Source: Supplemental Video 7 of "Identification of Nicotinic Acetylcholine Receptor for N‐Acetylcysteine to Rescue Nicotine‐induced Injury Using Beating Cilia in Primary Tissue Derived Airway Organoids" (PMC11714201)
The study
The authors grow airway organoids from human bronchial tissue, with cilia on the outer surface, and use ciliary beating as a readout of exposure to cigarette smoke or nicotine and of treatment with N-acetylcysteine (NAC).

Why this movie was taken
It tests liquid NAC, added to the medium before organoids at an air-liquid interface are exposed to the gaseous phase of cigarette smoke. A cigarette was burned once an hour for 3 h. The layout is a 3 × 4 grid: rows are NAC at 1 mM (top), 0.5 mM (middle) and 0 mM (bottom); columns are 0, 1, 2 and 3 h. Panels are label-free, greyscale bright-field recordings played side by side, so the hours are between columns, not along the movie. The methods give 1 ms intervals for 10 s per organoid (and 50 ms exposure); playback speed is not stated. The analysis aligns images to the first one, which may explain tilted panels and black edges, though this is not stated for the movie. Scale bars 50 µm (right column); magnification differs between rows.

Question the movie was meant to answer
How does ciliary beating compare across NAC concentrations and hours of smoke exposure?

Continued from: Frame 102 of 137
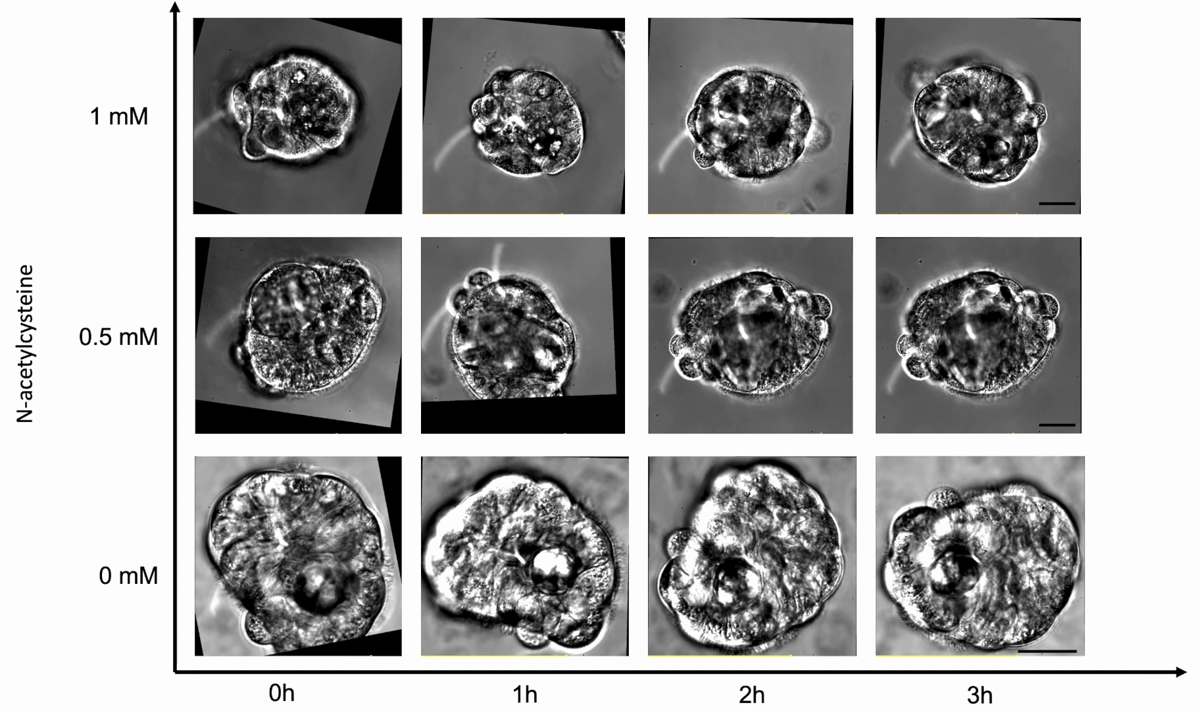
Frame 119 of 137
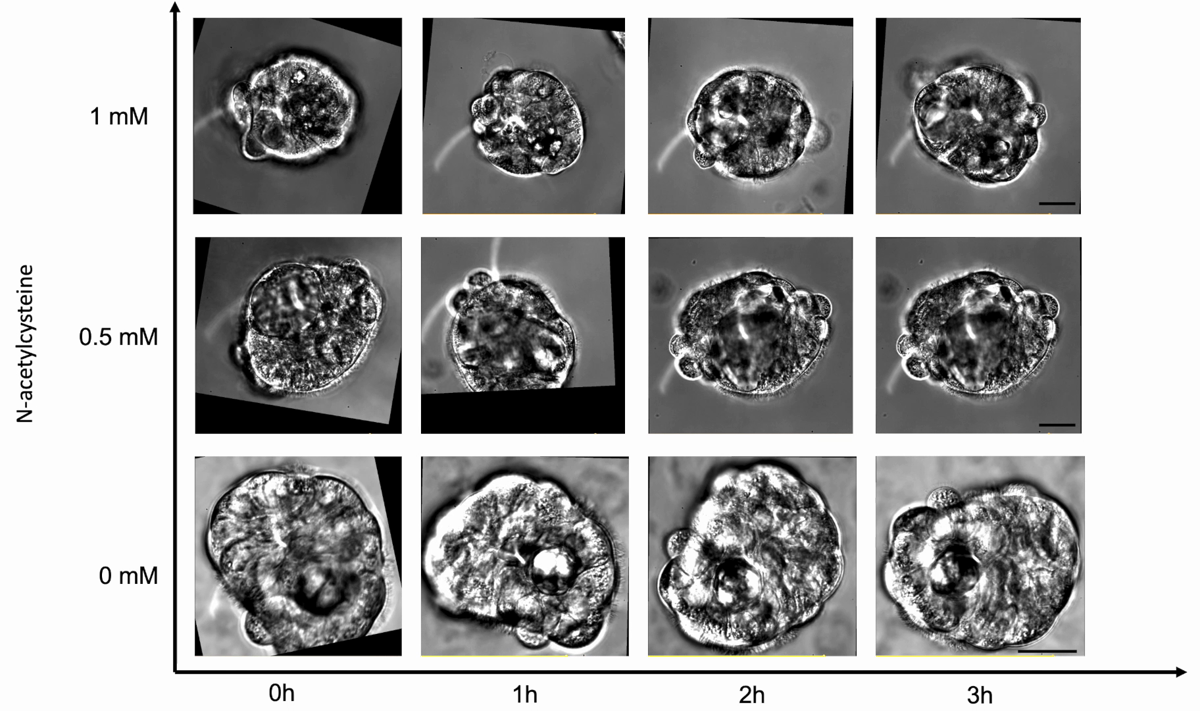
The untreated organoid before smoke is probably rolling slightly or moving through the focal plane. Its rounded inclusion loses some of its sharp upper edge, and the dark patch in the tissue between it and the ciliated flank deepens, while the outline and attached bleb barely change. That patch was already there at the start, and the interior has become more like its early pattern than it was halfway through, so this looks like a slow rock partly back and not a one-way change. In-plane drift would leave the internal pattern intact, whereas tilting or a height change brings a different optical section into focus. Uneven ciliary thrust could do this, but so could focus drift, flow or an inclusion shifting inside a lumen.

The 0.5 mM organoid at 1 h keeps sliding, losing a little more of its lower pole from view, and its flank fringe persists. Tufts on the untreated organoid at 1 h still change outline over fixed cells, which fits continued beating. The 1 mM organoids at 2 and 3 h turn by a fraction of a degree with active rim patches. The untreated one at 3 h has neither, and its stationary tufts show that its cilia have stopped and not been shed.

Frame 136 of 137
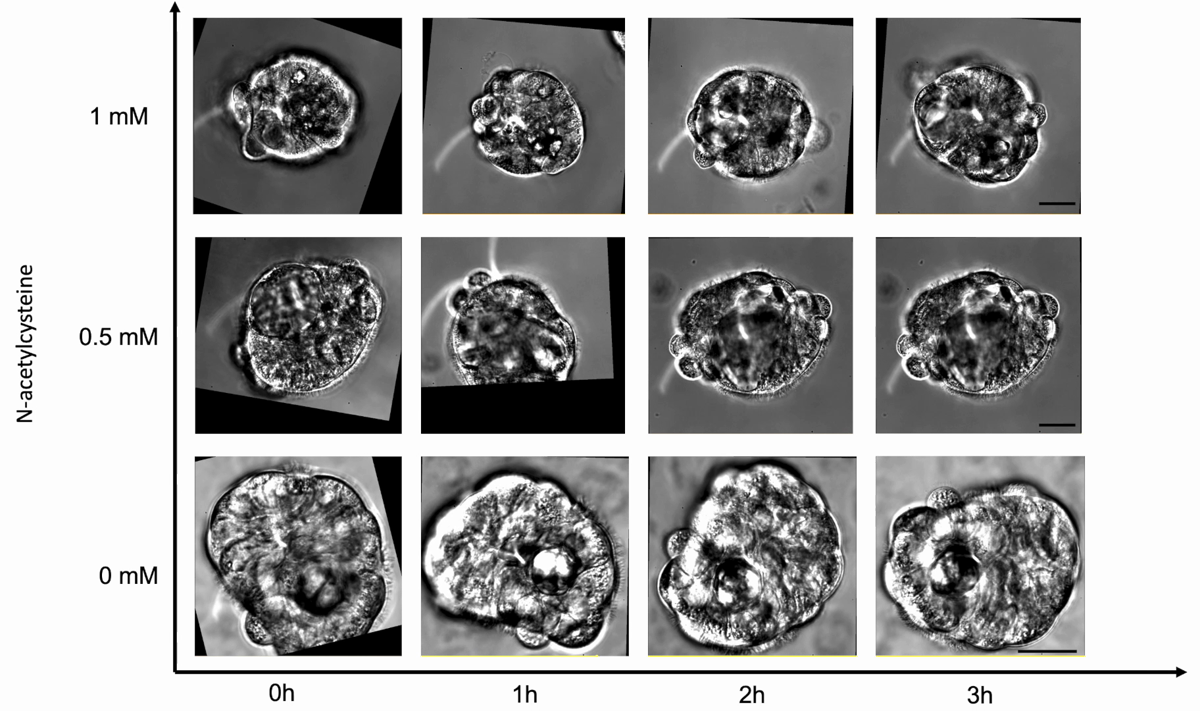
The epithelia end the recording in nearly the state they began it, with most multiciliated cells still changing their fringe while the tissue beneath stays intact. On the untreated organoid at 1 h, and on the flank of the untreated one at 0 h, tufts keep regrouping over fixed cells, which fits beating continuing to the end. The 0.5 mM organoid at 1 h slides slightly further. The interior of the untreated 0 h organoid scarcely changes over this interval, so its optical section has settled.

Smoke injury and glutathione replenishment by NAC generally develop over minutes to hours, so any protection should appear as differences between columns. Without NAC the moving part of the rim shrinks from broad stretches at 0 and 1 h to an arc and a patch at 2 h and nothing at 3 h. At 1 mM several patches still move at 3 h. This fits NAC keeping ciliary motors working, and smoke stopping them while the tufts survive. Organoid shapes and blebs differ between most hours, so these may be different organoids or different views, with unequal ciliary cover. Motion at 1 mM is also less extensive at 3 h than at 1 h, so protection may be partial.

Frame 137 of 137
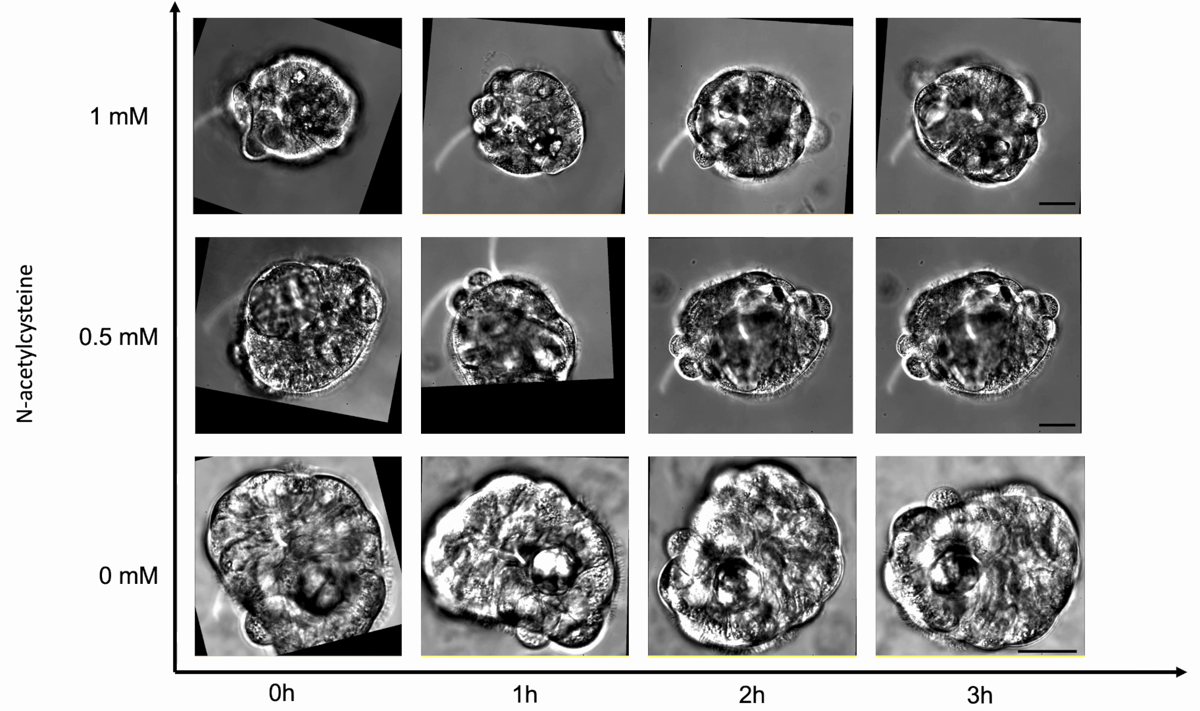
The epithelia stay intact over this last single-frame step and shed no cells. Seven of the twelve recordings simply repeat their previous image, among them every 1 h organoid and all the smoke-exposed untreated ones, so their stillness here says nothing about their cilia. Those that do refresh show where cilia are working. The fringe changes on the organoid shown for 0.5 mM at 2 and 3 h, while its cells stay exactly in place. On the untreated organoid before smoke, the tufts at the upper pole and along the flank take slightly different outlines, while the cell folds, inclusion and attached bleb beneath them stay put. A change at the rim without movement of the body fits cilia bending on a much shorter timescale than the organoid's slow drift, as dynein-driven strokes would.

The 0.5 mM organoid at 0 h tilts by up to about a degree in this one step, more than its slow turning would give, so this is probably a small alignment correction and not a kick from its cilia. One pair of frames cannot rank the NAC doses.

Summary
These organoids are balls of bronchial epithelium with multiciliated cells facing the medium. In airway epithelium generally, dynein bends each cilium using ATP. Smoke oxidants and aldehydes can impair that, while NAC can support glutathione. The exposure hours lie between columns, so each panel is one short recording.

Motion of the ciliary fringe over still cells marks beating, and its pattern holds throughout (frames 1 to 137). Without NAC it is broad at 0 and 1 h, reduced to a short arc and one patch at 2 h, and absent at 3 h, although tufts still stand on that rim. At 1 mM patches still move at 1, 2 and 3 h. At 0.5 mM the fringe moves in every panel. If margins reflect alignment, the 0 h organoids turned slowly by roughly 10 to 15 degrees, the 1 mM organoids at 1 to 3 h by about 4 or 5, and the 0.5 mM organoid at 1 h slid until its lower pole left the field (frames 54 to 137). Ciliary thrust, flow or stage drift could each do this. The untreated 0 h organoid's shrinkage at frames 83 and 84 was an alignment error; its interior pattern changed slowly and then partly returned (frames 102 to 137), suggesting a slight roll or focus change. No epithelium visibly broke.

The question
The movie answers in part: after 3 h of smoke, cilia beat with 1 mM NAC and not without it. Moving stretches cover about 40% of the untreated rim at 0 h (a rough figure, since that image jitters), 30% at 1 h, 5% at 2 h and none at 3 h, against about 45%, 30% and 15% at 1 mM for 1, 2 and 3 h. The paper's other smoke recordings also go still at 3 h without NAC, while a healthy control and aerosol NAC organoids keep moving, so this arrest is unlikely to be a quirk of one organoid. Protection at 1 mM looks partial. The two NAC doses cannot be ranked, because the 0.5 mM panels labelled 2 and 3 h are one recording shown about 16 frames apart, so at least one hour at that dose is missing. One organoid per condition, differing focus and magnification, and unknown playback speed leave beat frequency and spread unmeasured.

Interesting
1. The untreated 3 h organoid keeps its tufts but they do not bend. Smoke may stop the motors, starve them of ATP, or thicken the surrounding fluid before cilia are lost. Elsewhere, hydrogen peroxide can halt airway cilia at once [PMC9979836], so oxidants are plausible. I am confident of the stillness, which a repeated still image could mimic, but not of its cause. Washing out smoke, then adding NAC or measuring ATP, would show whether arrest is reversible and why.

2. The 0.5 mM organoid at 1 h shifts by roughly 70 µm by the row's scale bar, if its margin tracks real motion. Patchy cilia might propel it, and another movie of the paper shows beating organoids that slide, turn or stay put, so displacement is a poor measure of beating. Confidence is low. Tracer beads would map flow, and a dynein inhibitor should stop self-propulsion but not drift.

3. All four untreated organoids contain a rounded inclusion, and the 0.5 mM organoid at 0 h holds a larger rounded compartment. These could be lumens left inside apical-out tissue, trapped dead cells, or cysts. They are present at 0 h, so smoke did not cause them. I am confident they exist, not what they are. Optical sections stained for tight junctions, acetylated tubulin and dead cells would tell.

